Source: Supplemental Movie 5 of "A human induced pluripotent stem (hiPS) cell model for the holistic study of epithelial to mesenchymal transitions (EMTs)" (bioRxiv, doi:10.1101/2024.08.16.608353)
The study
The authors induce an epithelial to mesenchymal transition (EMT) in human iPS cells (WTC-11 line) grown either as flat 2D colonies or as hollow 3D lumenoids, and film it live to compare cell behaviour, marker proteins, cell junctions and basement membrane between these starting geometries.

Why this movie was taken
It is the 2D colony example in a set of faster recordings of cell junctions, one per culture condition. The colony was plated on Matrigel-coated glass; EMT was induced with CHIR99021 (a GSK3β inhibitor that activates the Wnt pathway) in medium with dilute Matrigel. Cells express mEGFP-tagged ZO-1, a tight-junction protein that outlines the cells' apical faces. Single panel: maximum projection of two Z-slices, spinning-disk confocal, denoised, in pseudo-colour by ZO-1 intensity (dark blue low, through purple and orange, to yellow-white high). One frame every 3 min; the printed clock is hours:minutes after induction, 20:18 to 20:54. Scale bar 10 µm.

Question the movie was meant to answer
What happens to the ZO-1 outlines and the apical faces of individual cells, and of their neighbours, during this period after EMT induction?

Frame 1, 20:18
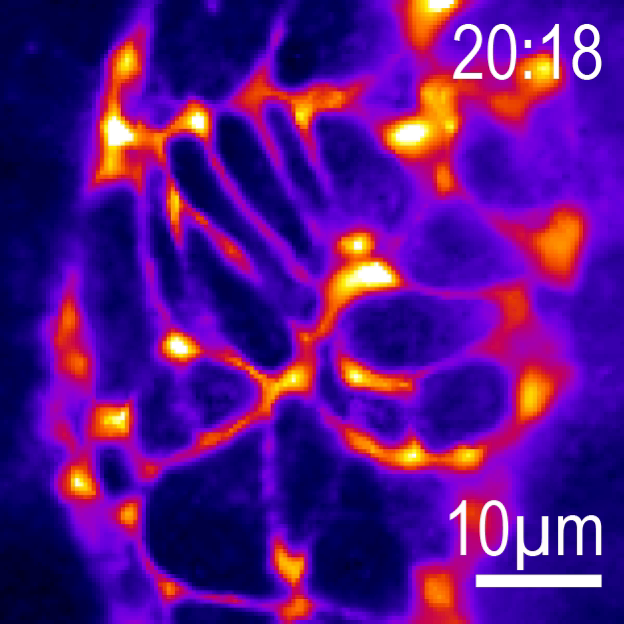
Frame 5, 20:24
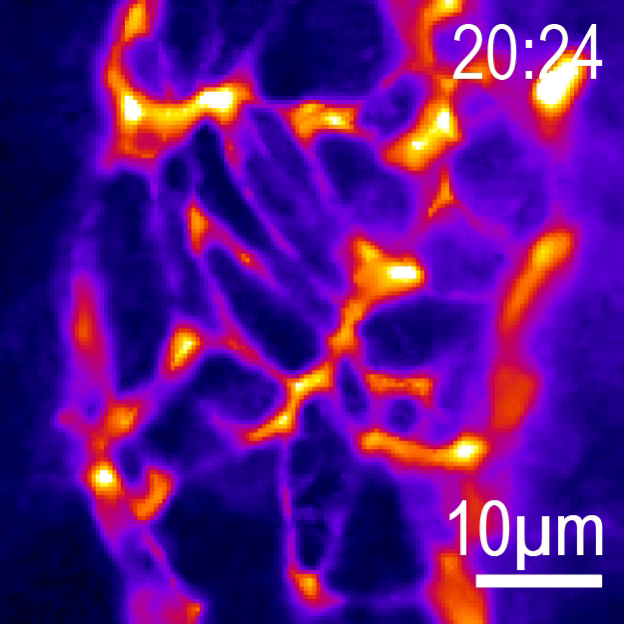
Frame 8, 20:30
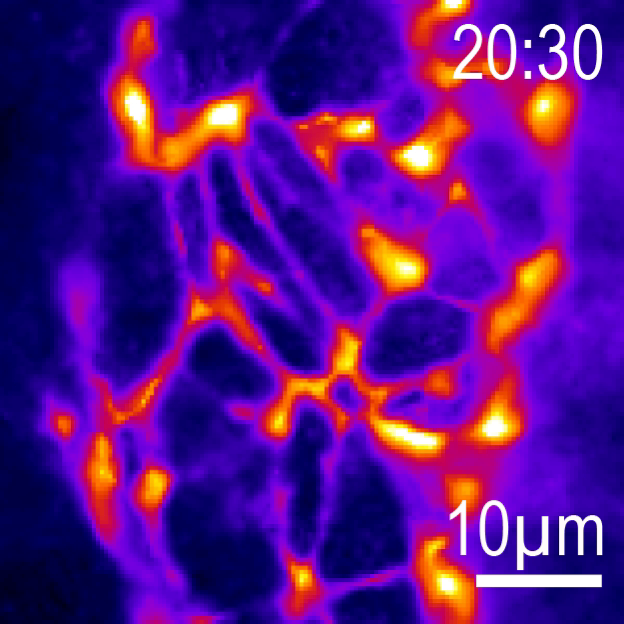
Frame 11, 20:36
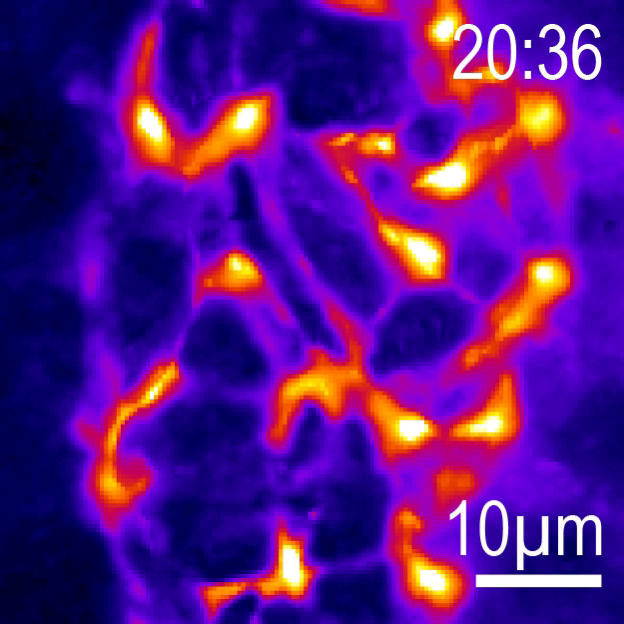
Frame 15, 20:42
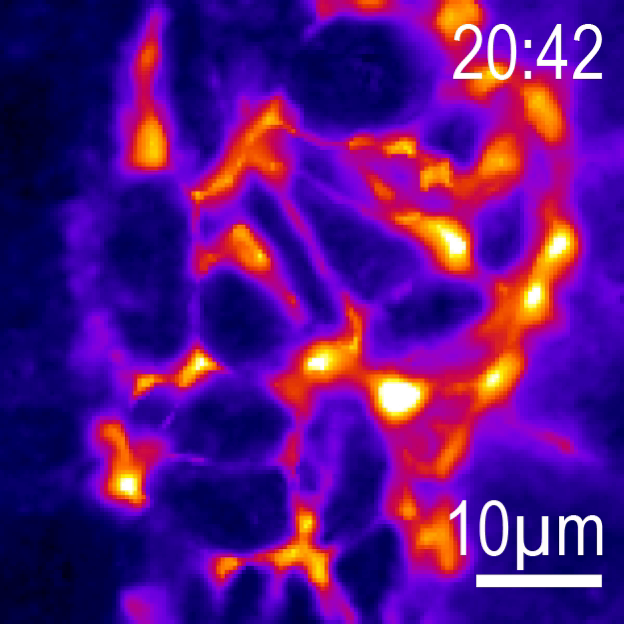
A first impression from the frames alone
A new junction may have partitioned one apical face, so the 'recovered' contact may partly be a different one. The notes treat this as one contact that fades and returns. In the close-ups, at 20:21 a faint line rises from the broken end of the ZO-1 stub into the three-cornered face and separates two dark lobes. It is longer at 20:24. By 20:27 it borders a rounded face on its central side, and by 20:33-20:39 it is a thin continuous edge. The two faces on its sides at 20:39 may therefore be the two lobes of the original face, with the lower one extending to where the faded contact lay. That could be a new interface after cell division, a hidden cell inserting its apex, or a contact whose end slid to a new vertex. Dividing epithelial cells are known to build a new junction between daughters while keeping the old belt. Which applies here is inference. It matters because 'junction lost then rebuilt' and 'new junction made elsewhere' mean different things for EMT reversibility.

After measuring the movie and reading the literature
Two faint cell borders, probably neither newly built
A faint line that seemed to split one cell's top surface is real but was already there in the first picture, and the old border beside it dimmed without being lost, so a newly built border is not needed to explain what is seen.

The decisive tests, a full Z-stack and nuclear and membrane labels, cannot be run: the movie is a projection of two slices with ZO-1 alone. This is one event in one movie.

The question is whether a ZO-1 contact that seems to vanish and return during human iPS cell EMT is one contact, or whether a new one formed inside a neighbouring apical face. The three-cornered face does hold two lobes. A spur lies between them at 20:21, is longer at 20:24, and is a closed edge by 20:27. By 20:39 three faces are stacked. The first reader was right that two lines must be kept apart.

The dating does not hold. I inverted the colour table and measured the barrier between lobes; inside undisputed faces it never exceeded 2.7 (28 pairs). Between the lobes it is already 16.7 at 20:18, falls to 7-10 at 20:21-20:24, then ranges from 11 to 31, above the null at 10 of 10 time points. A profile and an automatic search agree at 20:18. That earlier evidence is a single denoised frame, and the line's upper end does look open at 20:21, so real growth is not excluded.

The original contact was not shown to be lost. Its barrier falls from 27.5 to 6.7 at 20:36 and recovers to 15.9, again above the null at 10 of 10, although haze contributes at 20:27-20:36 and the ridge filter is unclear at 20:36. Its left half keeps its place while its right end shifts. The lower line at 20:39 is most simply the old contact and the upper one a different contact (about 70%).

Why they dim is undecided. Haze, a local dip in sharpness and the paper's plots of ZO-1 height suggest depth. My test of that went against a shared focus shift: a neighbouring edge stayed bright as the contact faded and dimmed as it recovered, and the two lines tend to vary oppositely, with no correlation significant. Local tilt or true ZO-1 redistribution both remain.

A new junction by division or insertion has about 18%. Similar lobes favour division; combined lobe area doubling argues against it. In Movie 6, one of three hand-followed edges dips and returns; no partition was seen in two other movies.

The paper does not discuss this face; Fig. 7D follows three others. The nearest work opened is mouse gastrulation, with oscillating apical areas and variable ZO-1 on all junctions. What is left is one ambiguous human example and a caution: neither "rebuilt" nor "new" should be read from it.

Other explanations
1. A genuinely new junction within one face, after division or with a hidden cell inserting (together about 18%). Division: for, peanut outline at 20:21 and similar lobes (52 and 43 um2), and a late furrow could already be present at 20:18; against, a line across the face at 20:18 that then weakens, no earlier frames to show rounding, A+B doubling rather than conserved. Insertion: for, A+B gains area; against, the line spans the face rather than opening as a ring, and both lobes exist at the start. Test needed: DNA and membrane labels; not available.
2. Vertex sliding or neighbour exchange so that the lines swap identity (about 7%). For: the right end of B|L shifts from y 410 to 442 at x=270. Against: the left half keeps its place.
3. Faint lines invented or shaped by denoising and projection (about 5%). For: the 20:18 line is one frame and raw data are absent. Against: the line persists over 10 time points. Saturation is about 2% and stable.

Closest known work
PMC10171865 (opened): mouse gastrulation EMT with ZO-1-GFP; apical areas oscillate, junctions shrink asynchronously, and ZO-1 is on all junctions at variable intensity. Same: uneven ZO-1 edges in an EMT sheet. Differs: mouse embryo; no fade-and-return or face partition in the passages read. Left as new: only one human-cell example of a contact dimming beside a second line.
PMC7616279 (opened in part): mouse 3D EpiSC delamination with loss of apical ZO-1; no live edge tracking in the passages read.
PMC5357043 (opened): its abstract notes lateral membrane remodelling at cytokinesis. PMC5361196 (not opened): junction tension in dividing Xenopus cells. That dividing epithelial cells build a daughter junction is established knowledge; no direct paper was found by search.

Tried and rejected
Depth as the settled cause was rejected after neighbour edges failed to dim together. Matplotlib colour maps did not fit; Fire did. Fixed seeds were unstable at 20:24 (3.9 against 9.5), so seeds were jittered. Area conservation is weak because watershed boundaries wander at 20:27-20:36. The ridge filter shows nothing clear of the faded contact at 20:36. Searches found no direct match for cytokinetic or leak-repair junction remodelling. Full Z-stack, DNA and membrane tests cannot be run here.

